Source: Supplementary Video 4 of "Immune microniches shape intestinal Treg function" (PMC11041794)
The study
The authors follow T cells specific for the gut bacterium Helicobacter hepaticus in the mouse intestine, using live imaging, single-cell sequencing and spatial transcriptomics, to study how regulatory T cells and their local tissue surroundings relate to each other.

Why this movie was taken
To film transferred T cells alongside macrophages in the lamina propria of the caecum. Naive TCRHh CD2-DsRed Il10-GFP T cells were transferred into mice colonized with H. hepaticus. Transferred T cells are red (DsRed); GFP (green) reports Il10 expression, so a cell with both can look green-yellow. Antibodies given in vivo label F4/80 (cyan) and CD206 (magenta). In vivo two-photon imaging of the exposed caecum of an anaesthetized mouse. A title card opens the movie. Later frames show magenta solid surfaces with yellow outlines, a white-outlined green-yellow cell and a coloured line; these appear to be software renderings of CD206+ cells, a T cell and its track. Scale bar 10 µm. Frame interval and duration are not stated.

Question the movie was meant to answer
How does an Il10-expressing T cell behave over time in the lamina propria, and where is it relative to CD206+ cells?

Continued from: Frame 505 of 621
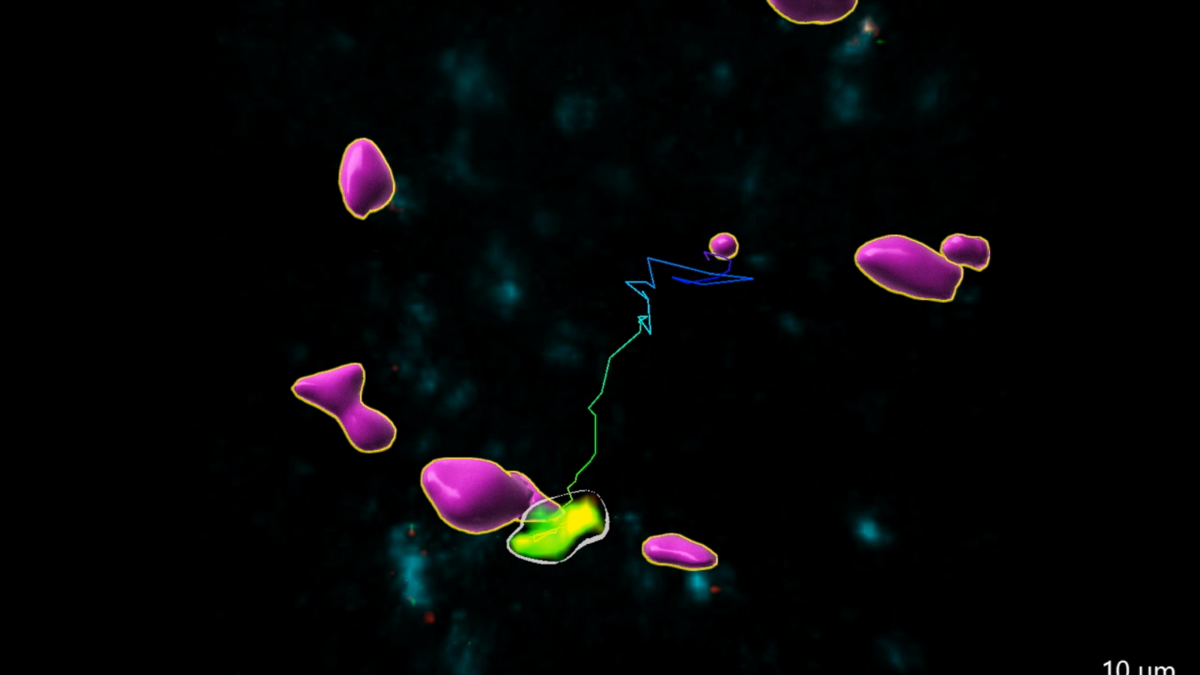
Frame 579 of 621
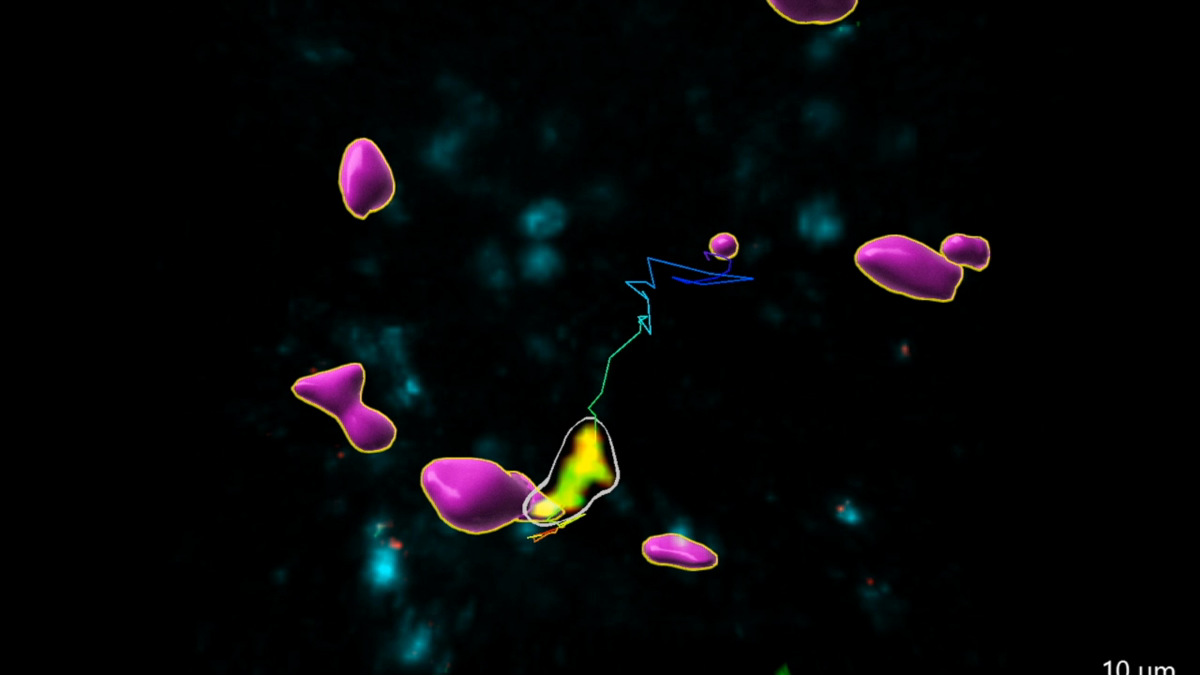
The TCRHh cell stays beside the cleft CD206+ object to the end of the recorded track, shortening into a compact body, which fits retention after its run. Its signal and outline also flicker and fade in the last time points, so part of that shrinkage is loss of signal. Its abrupt reappearance at the start is the recording replaying, not a return trip, so the second pass repeats the same journey rather than confirming it independently.

The replay clarifies the order. The cell first reshapes beside the small CD206+ piece, then briefly becomes waisted, perhaps squeezing through matrix, though its doubled outline suggests split segmentation. It then elongates, runs, and meets the CD206+ object's narrow end with a tapered leading tip, as a crawling T cell would on probing a neighbour.

GFP brightens during the wandering and the run, with DsRed brightening alongside, so it precedes contact and is at least partly a change in depth or focus. At the end of the first pass the balance tips furthest toward GFP, but only because DsRed drops away while GFP stays level and then dims. Contact therefore has no visible effect on the Il10 reporter here, and none would be expected at once, since transcription and GFP maturation usually take tens of minutes or more.

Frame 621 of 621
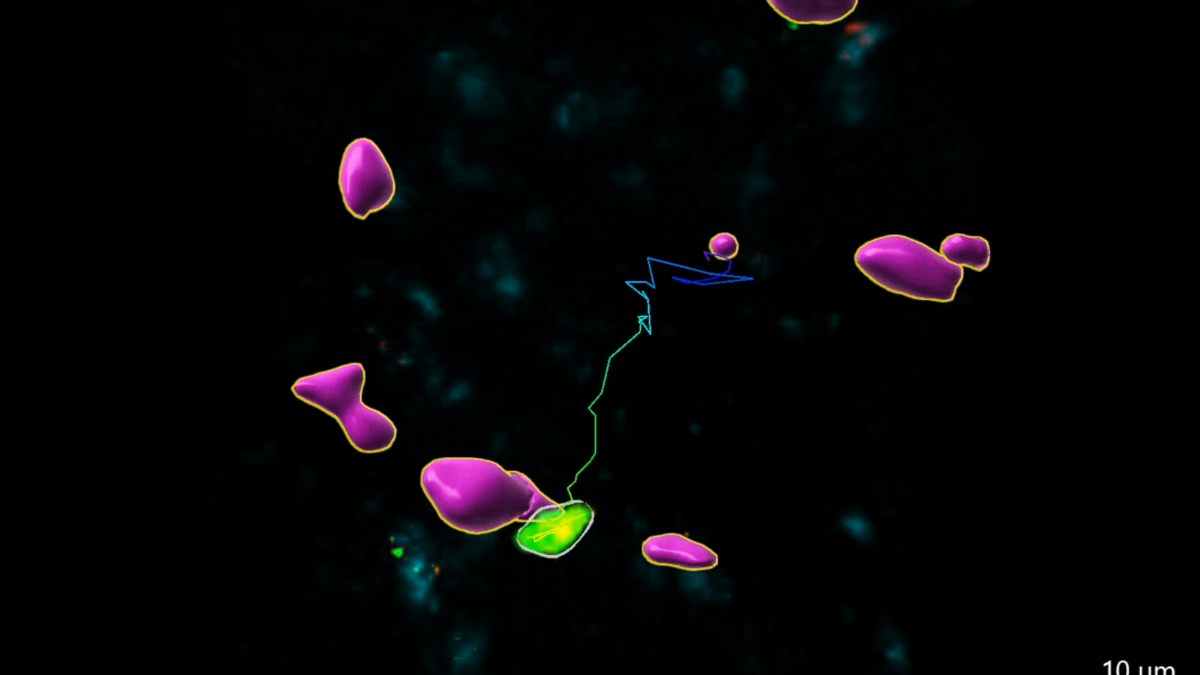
The TCRHh cell changes from crawling to lingering beside the cleft CD206+ object. Its tapered tip touches the narrow end first, then the rear swings down and the bent body lies along that end. It then shortens and makes only small back-and-forth shifts, little larger than the residual tissue jitter, so it is close to stationary. In other T cells, receptor signalling stops migration and removes the trailing uropod (PMC2928276). Antigen recognition is thus one possible cause here, and local chemokine, adhesion or confinement are others. Overlap in this fixed view still does not prove membrane contact.

The balance shifts toward GFP after first touch, building as the cell settles. GFP itself hardly changes, whereas DsRed falls by about half and F4/80 dims as well, so DsRed bleaching or a change in depth explains the shift better than new Il10 transcription. The track line also adds to the apparent central overlap. The movie therefore supports an Il10-expressing T cell migrating and being retained near a CD206+ cell, but not contact-induced Il10.

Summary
In the caecal lamina propria, resident macrophages sample microbial material and can present it to CD4 T cells, whose IL-10 restrains macrophage inflammation, as known from other work; in mice carrying H. hepaticus, loss of IL-10 leads to macrophage-rich colitis (PMC5778360). No clock is shown, so times here are frame numbers. After a title card (to about 119), one TCRHh cell appears with strong DsRed and GFP overlap, showing the Il10 locus is already on (121). From 121 to 419 the tissue is only being turned in view, at a single time point, because the last view matches the first. This shows that the larger CD206+ cells are separate neighbours, at least one T cell length away, while a small CD206+ piece stays beside the T cell. The recording in time runs from 421 to about 519. The T cell first remodels its shape with little net progress, and much of its sideways zigzag is tissue motion. It then elongates, runs fairly straight for about two of its own lengths, meets the narrow end of a cleft CD206+ object (about 477) and stays beside it. The recording replays from 521. At 621 the cell is compact and GFP-dominant beside that object, where its track folds into short steps.

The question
The movie answers the question partly. An Il10-expressing T cell shows local remodelling, a directed run and lingering. It begins beside a small CD206+ piece (121, 379) and ends against a cleft CD206+ object (about 477 to 519, repeated to 621), staying for roughly the last two fifths of the recording. The run and the lingering are well supported, because the surrounding tissue does not share the run. Nearness at the start is well supported by views from many angles. Nearness at the end is likely but less exact: it is seen from one fixed angle, and the CD206+ surfaces never change while the tissue drifts, so they probably come from one time point. Membrane contact is not shown. With one cell and no stated frame interval, the movie cannot give speed or dwell time, or show a preference for CD206+ cells, antigen recognition or IL-10 delivery. In the companion recording of the same kind of T cells without macrophage labels (Supplementary Video 3), one tracked cell stays within about 4 µm for some 20 minutes while others travel, so lingering is not unique to this cell, and what holds such cells cannot be read from one encounter.

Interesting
1. GFP gains on DsRed from start to end (121 versus 621), in two steps. Before arrival both labels brighten, GFP more. After arrival GFP is level and DsRed falls by about half. A depth or focus change followed by DsRed bleaching fits this better than rising Il10 transcription, though a real earlier rise is not excluded. Confidence that contact raised the reporter is very low. Ratio imaging with a constitutive GFP control, unsaturated DsRed and a known frame interval would test this.

2. The T cell moves away from one CD206+ piece, runs, then shortens and stays at another CD206+ object. This could be serial sampling, with retention where antigen or chemokine is stronger. The change in behaviour is fairly certain, its cause is not. MHC class II blockade, chemokine receptor blockade, calcium reporters and non-specific T cells as controls could separate these explanations, with CD206 imaged and drift-corrected at every time point.

3. Some bright F4/80+ patches carry small DsRed-range and GFP-range specks (121, 287, 379). Macrophages may have engulfed transferred T cell fragments, but autofluorescent lysosomes are at least as likely. Confidence is low. Imaging mice without transferred cells, spectral unmixing and staining for lysosomes and DsRed would distinguish them.

4. An object with GFP but no visible DsRed appears briefly at the edge of the field (about 431 to 457). It could be a host reporter cell, such as the Foxp3-GFP host cells named in Supplementary Video 3, or autofluorescence; the host strain here is not stated. Confidence is low. Imaging the same host without transfer would tell.

